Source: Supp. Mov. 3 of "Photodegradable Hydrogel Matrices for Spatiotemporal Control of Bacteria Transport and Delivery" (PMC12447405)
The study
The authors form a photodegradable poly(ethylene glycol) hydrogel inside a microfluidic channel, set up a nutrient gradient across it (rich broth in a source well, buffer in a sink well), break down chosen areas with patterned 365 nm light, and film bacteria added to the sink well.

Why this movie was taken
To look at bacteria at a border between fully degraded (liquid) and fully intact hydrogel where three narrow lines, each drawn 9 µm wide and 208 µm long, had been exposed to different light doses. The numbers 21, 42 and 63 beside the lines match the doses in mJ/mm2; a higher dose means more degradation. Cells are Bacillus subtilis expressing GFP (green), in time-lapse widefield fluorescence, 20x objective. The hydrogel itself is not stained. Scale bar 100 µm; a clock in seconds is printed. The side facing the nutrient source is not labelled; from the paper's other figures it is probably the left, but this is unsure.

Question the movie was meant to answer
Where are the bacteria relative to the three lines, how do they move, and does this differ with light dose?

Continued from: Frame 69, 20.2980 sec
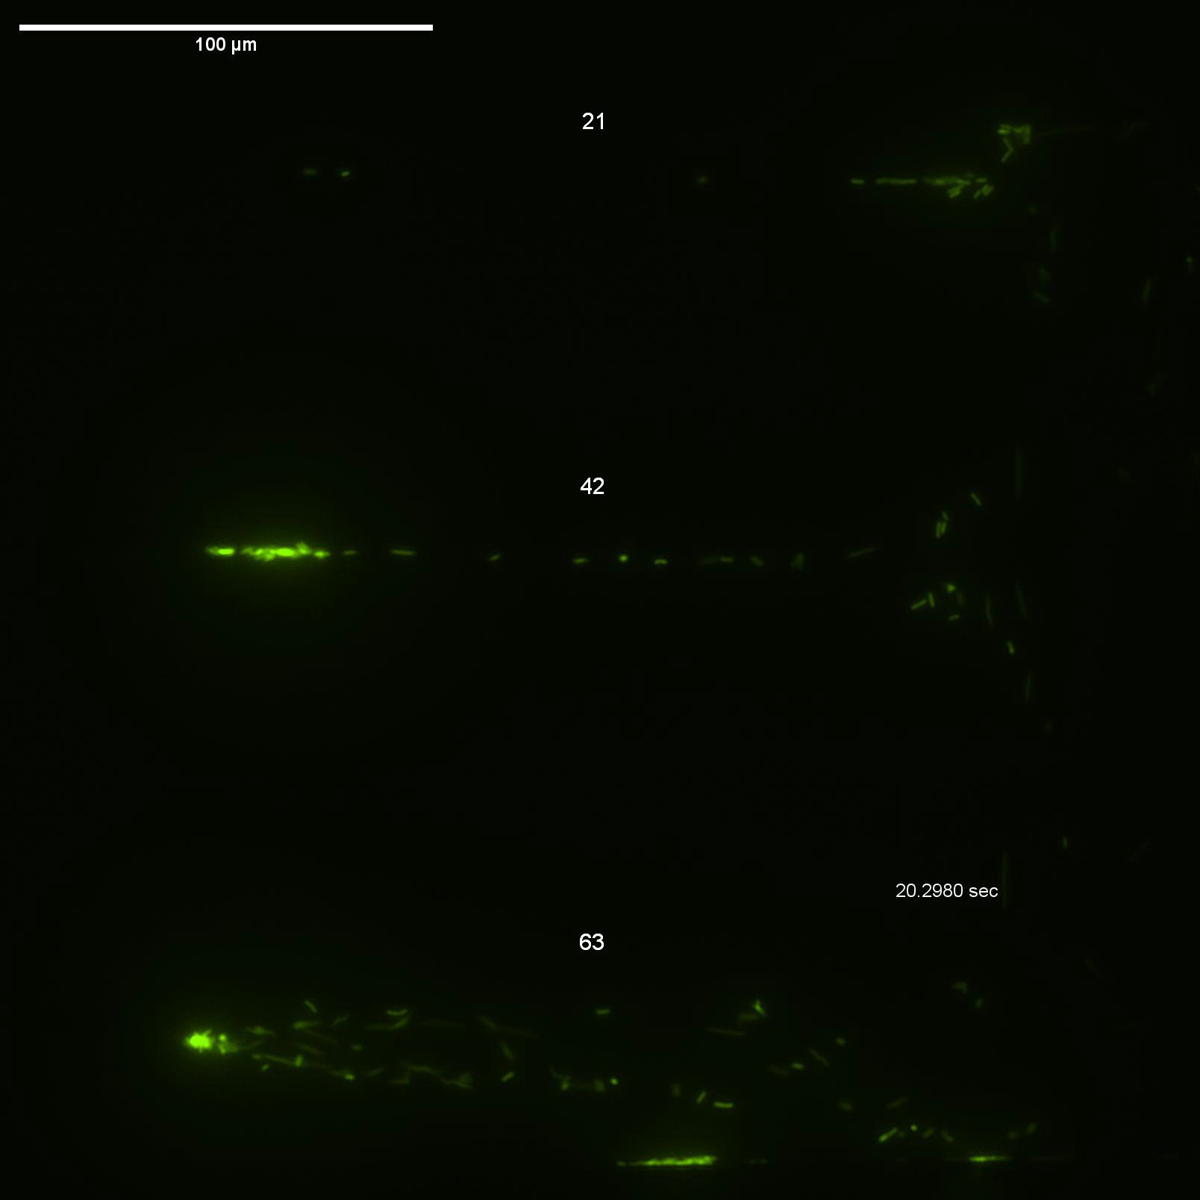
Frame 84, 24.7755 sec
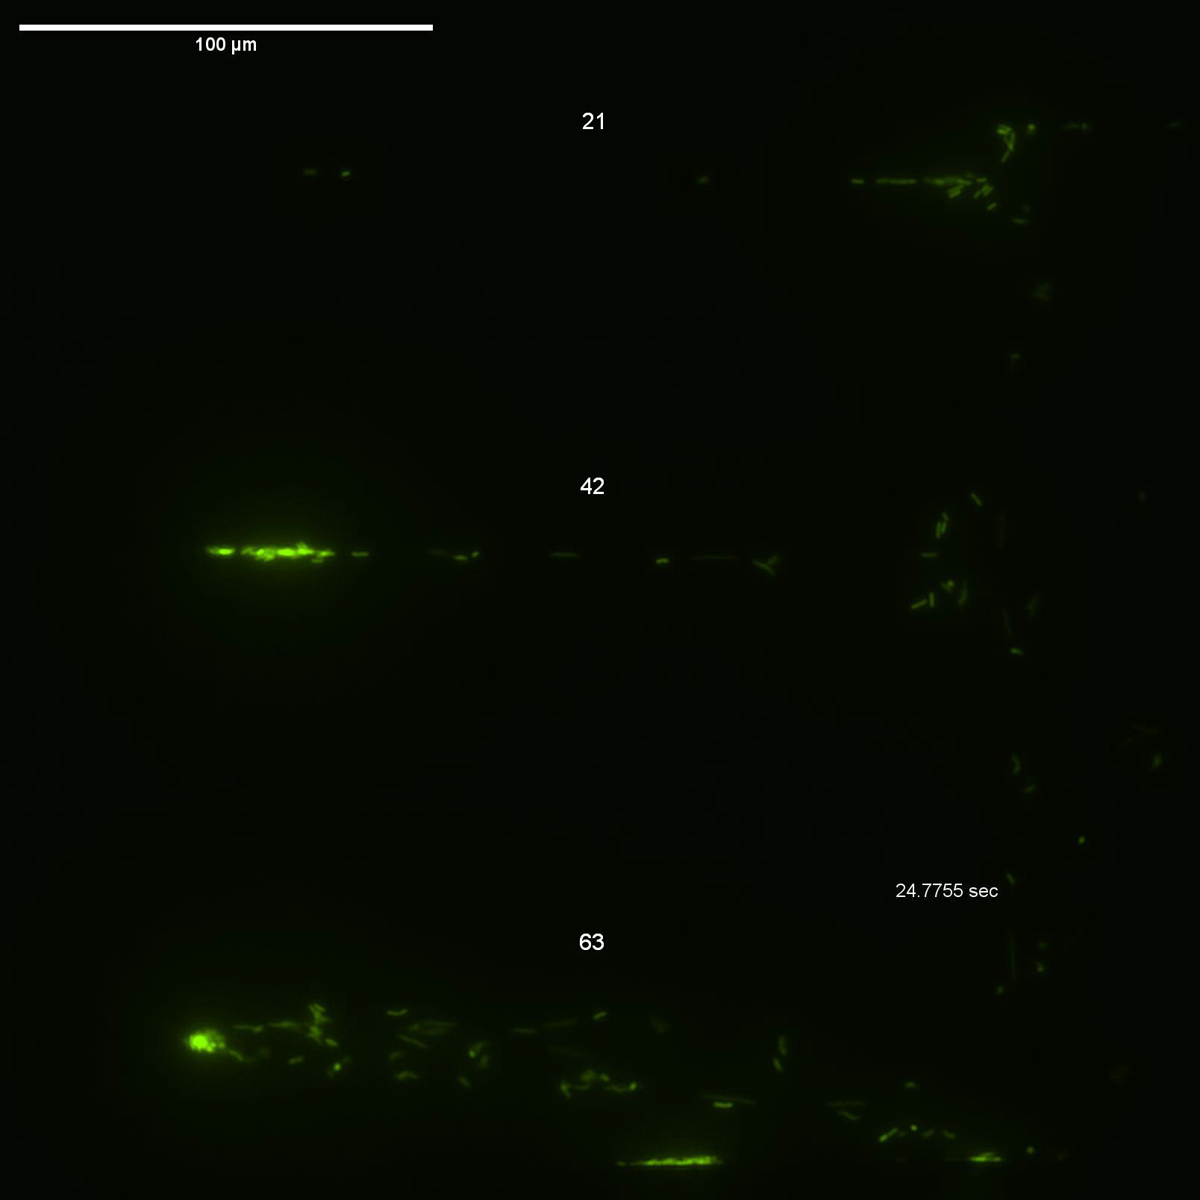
At 63, swimmers collect around a held cell as well as at the tip. The innermost upper-flank rod stays fixed while others approach, and by 24.8 s several touch it in a small clump. Gripped cells and firm gel probably act as snags that start such clumps. The tip cluster becomes rounder and broader again, so its margin regains cells after loosening. Swimmers no longer keep to the two flanks but spread across the middle within a second, so the wall guidance I suggested was brief at best.

At 42, the two rods trailing the inner group close up to it by about 22.7 s. A rod then reappears just behind it, probably pulled from its edge, so exchange continues. Farther out, one cell moves inward about 15 µm and stops beside a stationary rod for roughly 2 s; another rod stays put throughout while neighbours appear to pass it. Local grip therefore varies along the track.

At 21, the inner file and deep cells remain held.

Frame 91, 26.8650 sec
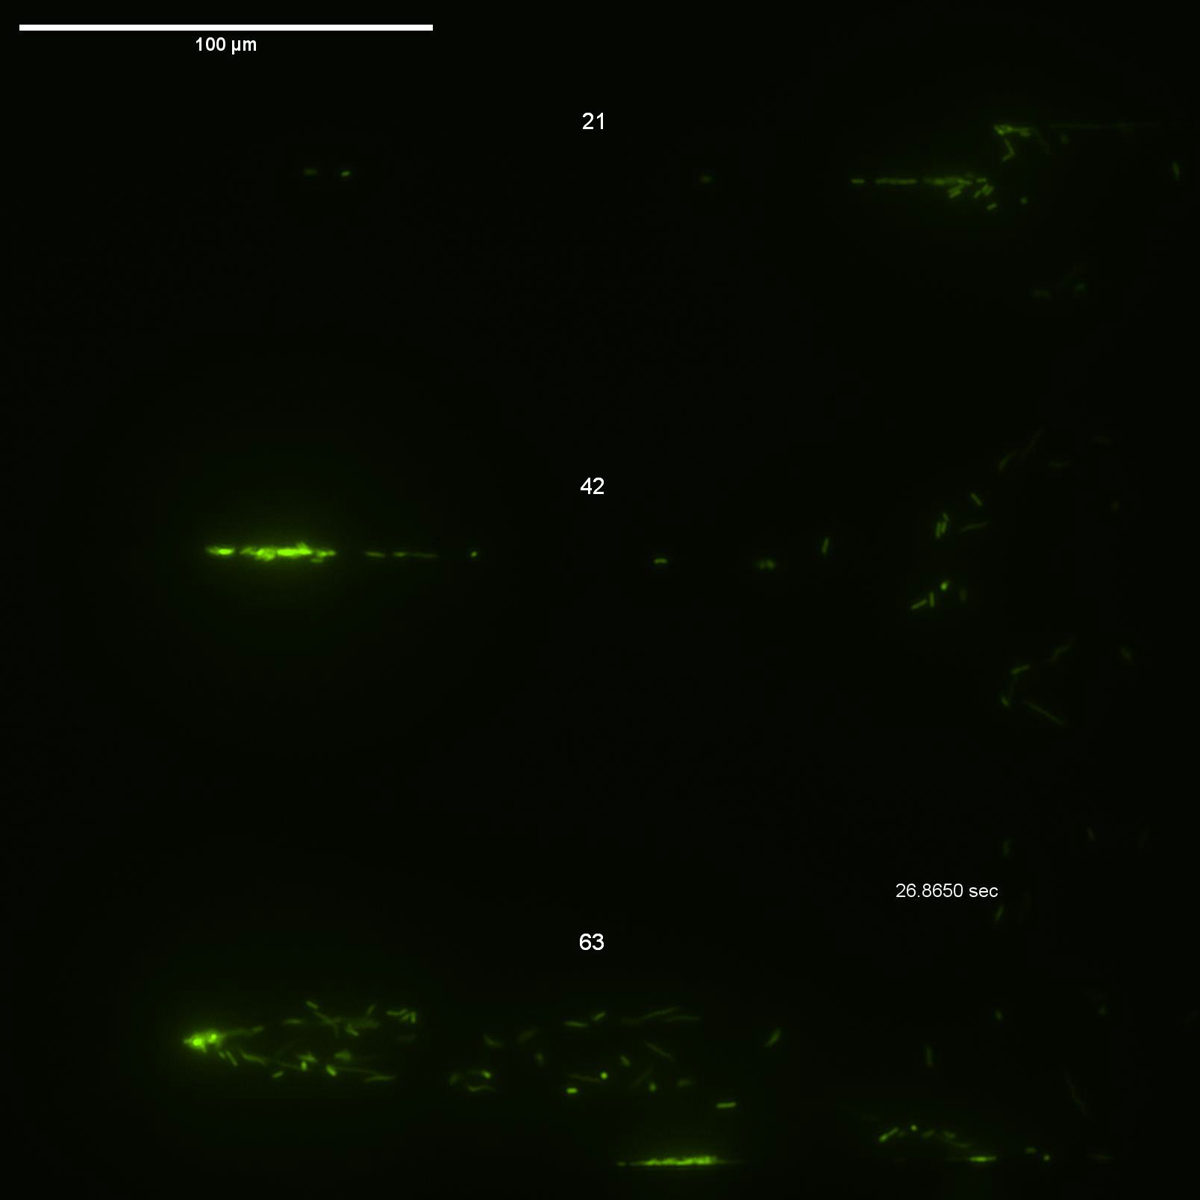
At 63, swimmers enter the inner end in a second wave, and snags catch cells only briefly. The clump around the innermost held rod breaks up within about 2 s, leaving that rod in place, while swimmers gather around the second held rod farther out. Over the same time, the compact tip cluster opens into separate rods and many cells crowd in behind it, so tip crowding rises and falls within seconds. Those cells again lie mostly in two bands that converge on the tip, so I dismissed wall guidance too quickly: it comes and goes. Firmer flanks probably help steer the cells.

Below 63, one swimmer runs straight from the small bright group nearer the mouth to the packed file, about 62 µm in 1.8 s (roughly 35 µm/s), and stops at the file's outer end. The two therefore lie on one continuous swimmable lane.

At 42, a mid-track rod swims inward about 14 µm in 0.9 s, and by 26.9 s three rods queue behind the inner group. Farther out, one cell leaves its stationary partner, moves about 13 µm toward the mouth and stops steeply across the track; the partner stays, probably gripped by network.

At 21, the inner file and deep cells remain held; only border cells swim.

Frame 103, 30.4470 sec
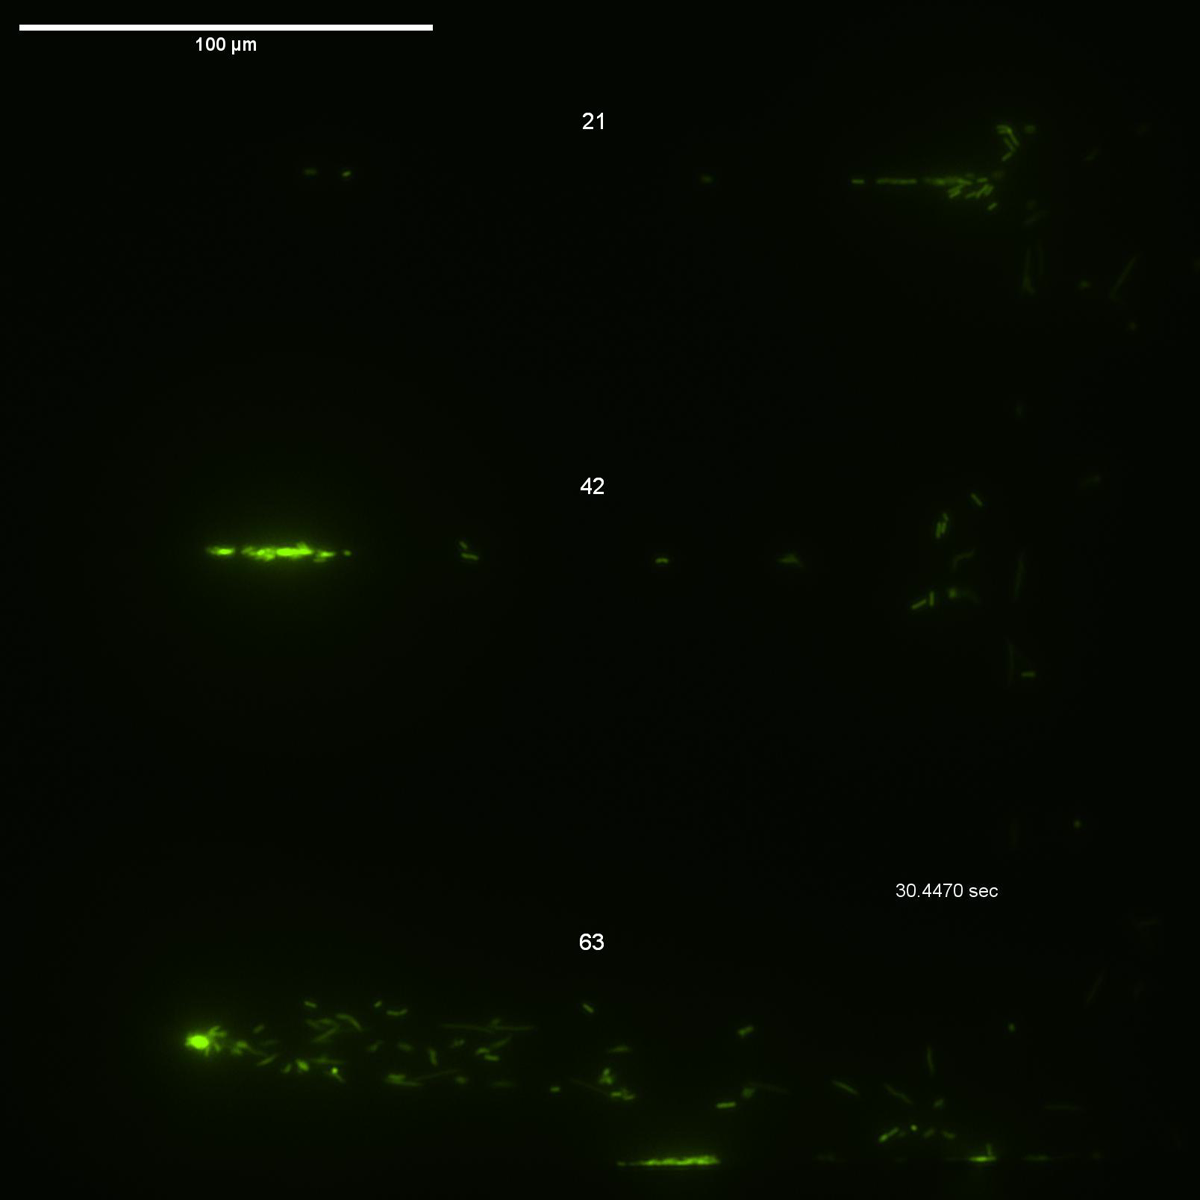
At 42, the inner group works as a partly reversible trap. The queued rods creep in and most have closed up to it by about 30 s, while its outer end shifts by less than about 1 µm, so arrivals pack in without clearly lengthening it. One rod instead heads back toward the mouth, travelling roughly 20 µm in about 1.2 s. It stops beside a cell that had held its place throughout, and the two are still together at 30.4 s. As with the earlier pairs, a stationary cell probably narrows the track and stalls passing swimmers. The gripped mid-track rod farther out stays put.

At 63, the tip cluster refills: the converging swimmers close in, and it becomes compact and round again by about 28.7 s while rods behind it spread across the middle. The clump around the second held rod disperses but leaves one rod lodged in the flank just beside it, there since about 27.2 s, which looks like a new capture. Farther out, visitors leave an upper-flank rod that has rocked near one spot since the start.

At 21, the inner file and deep cells remain held.

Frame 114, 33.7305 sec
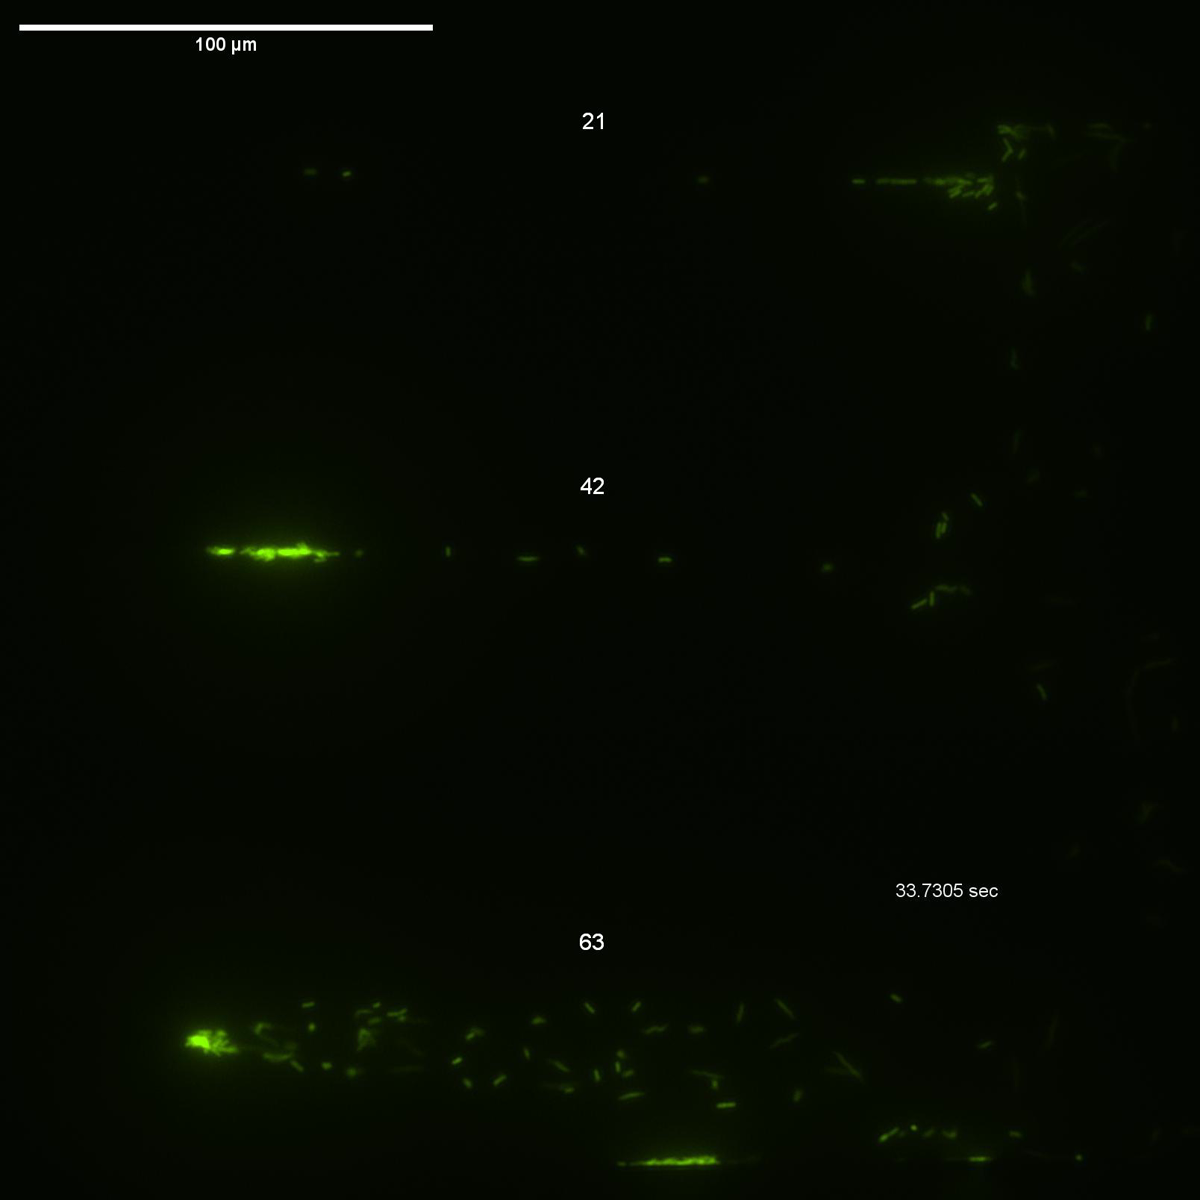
At 42, gripped cells slow some traffic without blocking it. A cell from the outer track swims inward about 50 µm in 3.3 s, reaches the long-held mid-track rod and slips past its side without stopping, then halts abruptly about 20 µm deeper. The track must therefore be locally wider than one cell or soft enough to yield. The stalled pair farther in also splits: one rod shifts several µm inward and stops, while the other travels roughly 17 µm toward the mouth and stops. Since neither keeps the shared spot, the cell I called held there was only stalled. A faint rod eases out of the inner group's outer end, so its margin is still exchanging cells.

At 63, the crowd behind the tip redistributes: swimmers spread outward until the zone is fairly evenly populated, while the tip cluster opens into a fan of rods. This favours continual exchange over one-way accumulation. The rod lodged beside the second held rod has now stayed about 6 s, strengthening the case for capture, and swimmers regather around that pair.

At 21, the inner file and deep cells remain essentially held.

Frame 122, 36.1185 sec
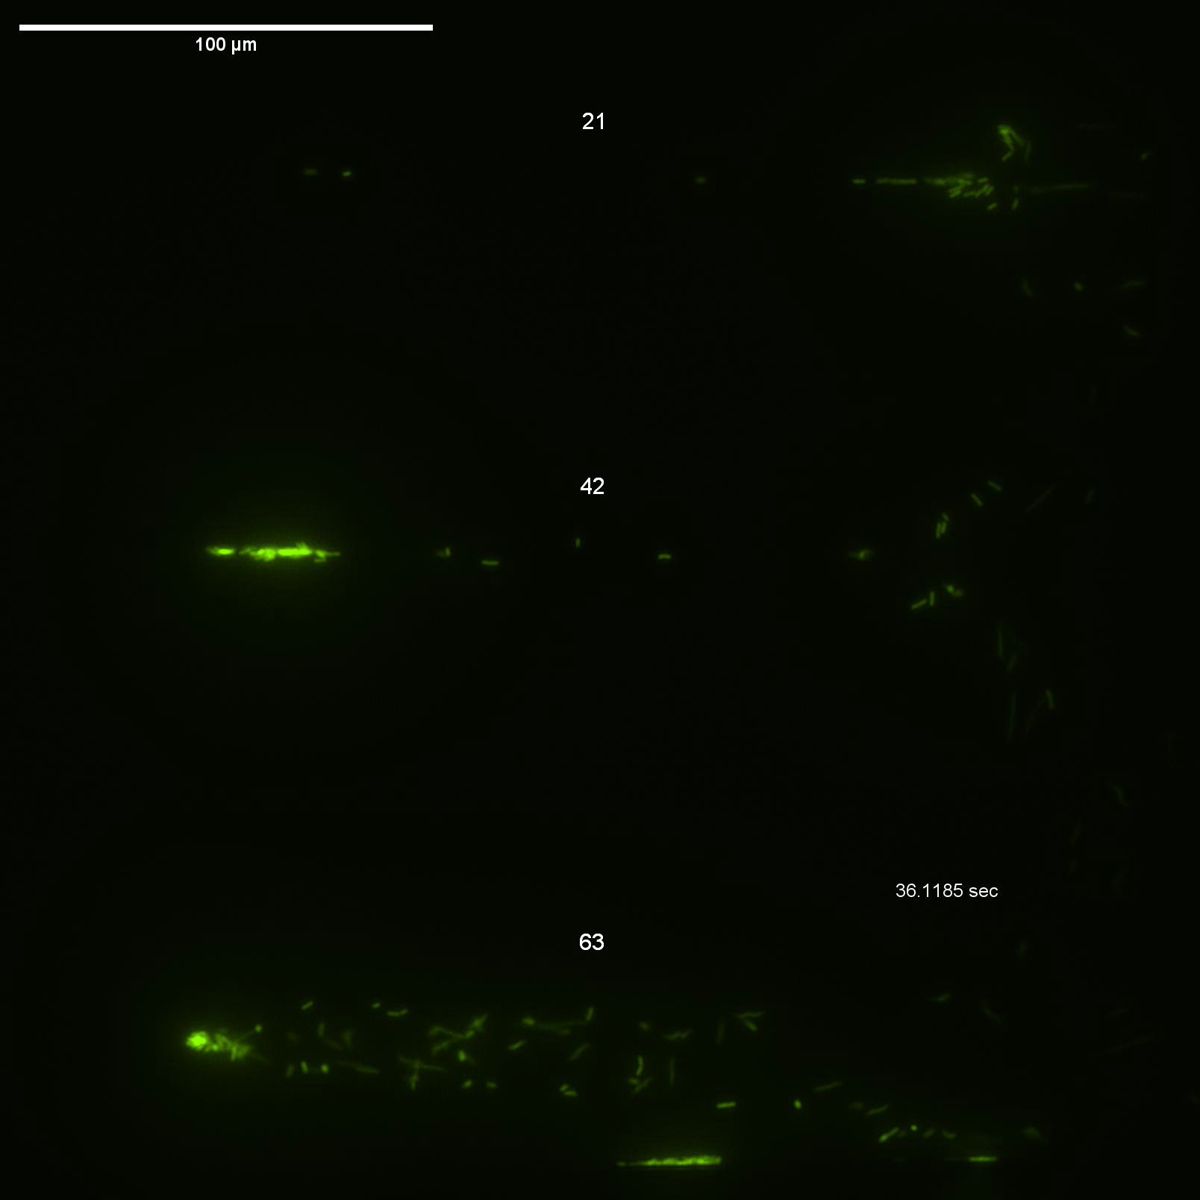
At 63, the swimming population shifts modestly inward again within about 2 s. Swimmers crowd the middle of the zone while its outer part thins only a little, and rods string out behind the tip cluster, whose outer edge loosens and lengthens by about 2 µm. This fits continued back-and-forth exchange; a shift this small, over seconds, cannot show chemotaxis. The outer upper-flank rod that has kept its place since the start briefly looks like a point before showing its length again, probably tilting about one gripped end. The swimmers around the second held rod disperse.

At 42, the rod trailing the inner group leaves it, swimming about 20 µm toward the mouth within roughly 1.5 s and stopping beside a stationary cell. Another rod moves inward about 11 µm in under a second, then stalls. This supports stop-and-go travel between snags, much like the hopping and trapping described for E. coli in porous media [PMC6502825].

At 21, the inner file and deep cells stay held; swimmers now streak just outside its mouth.

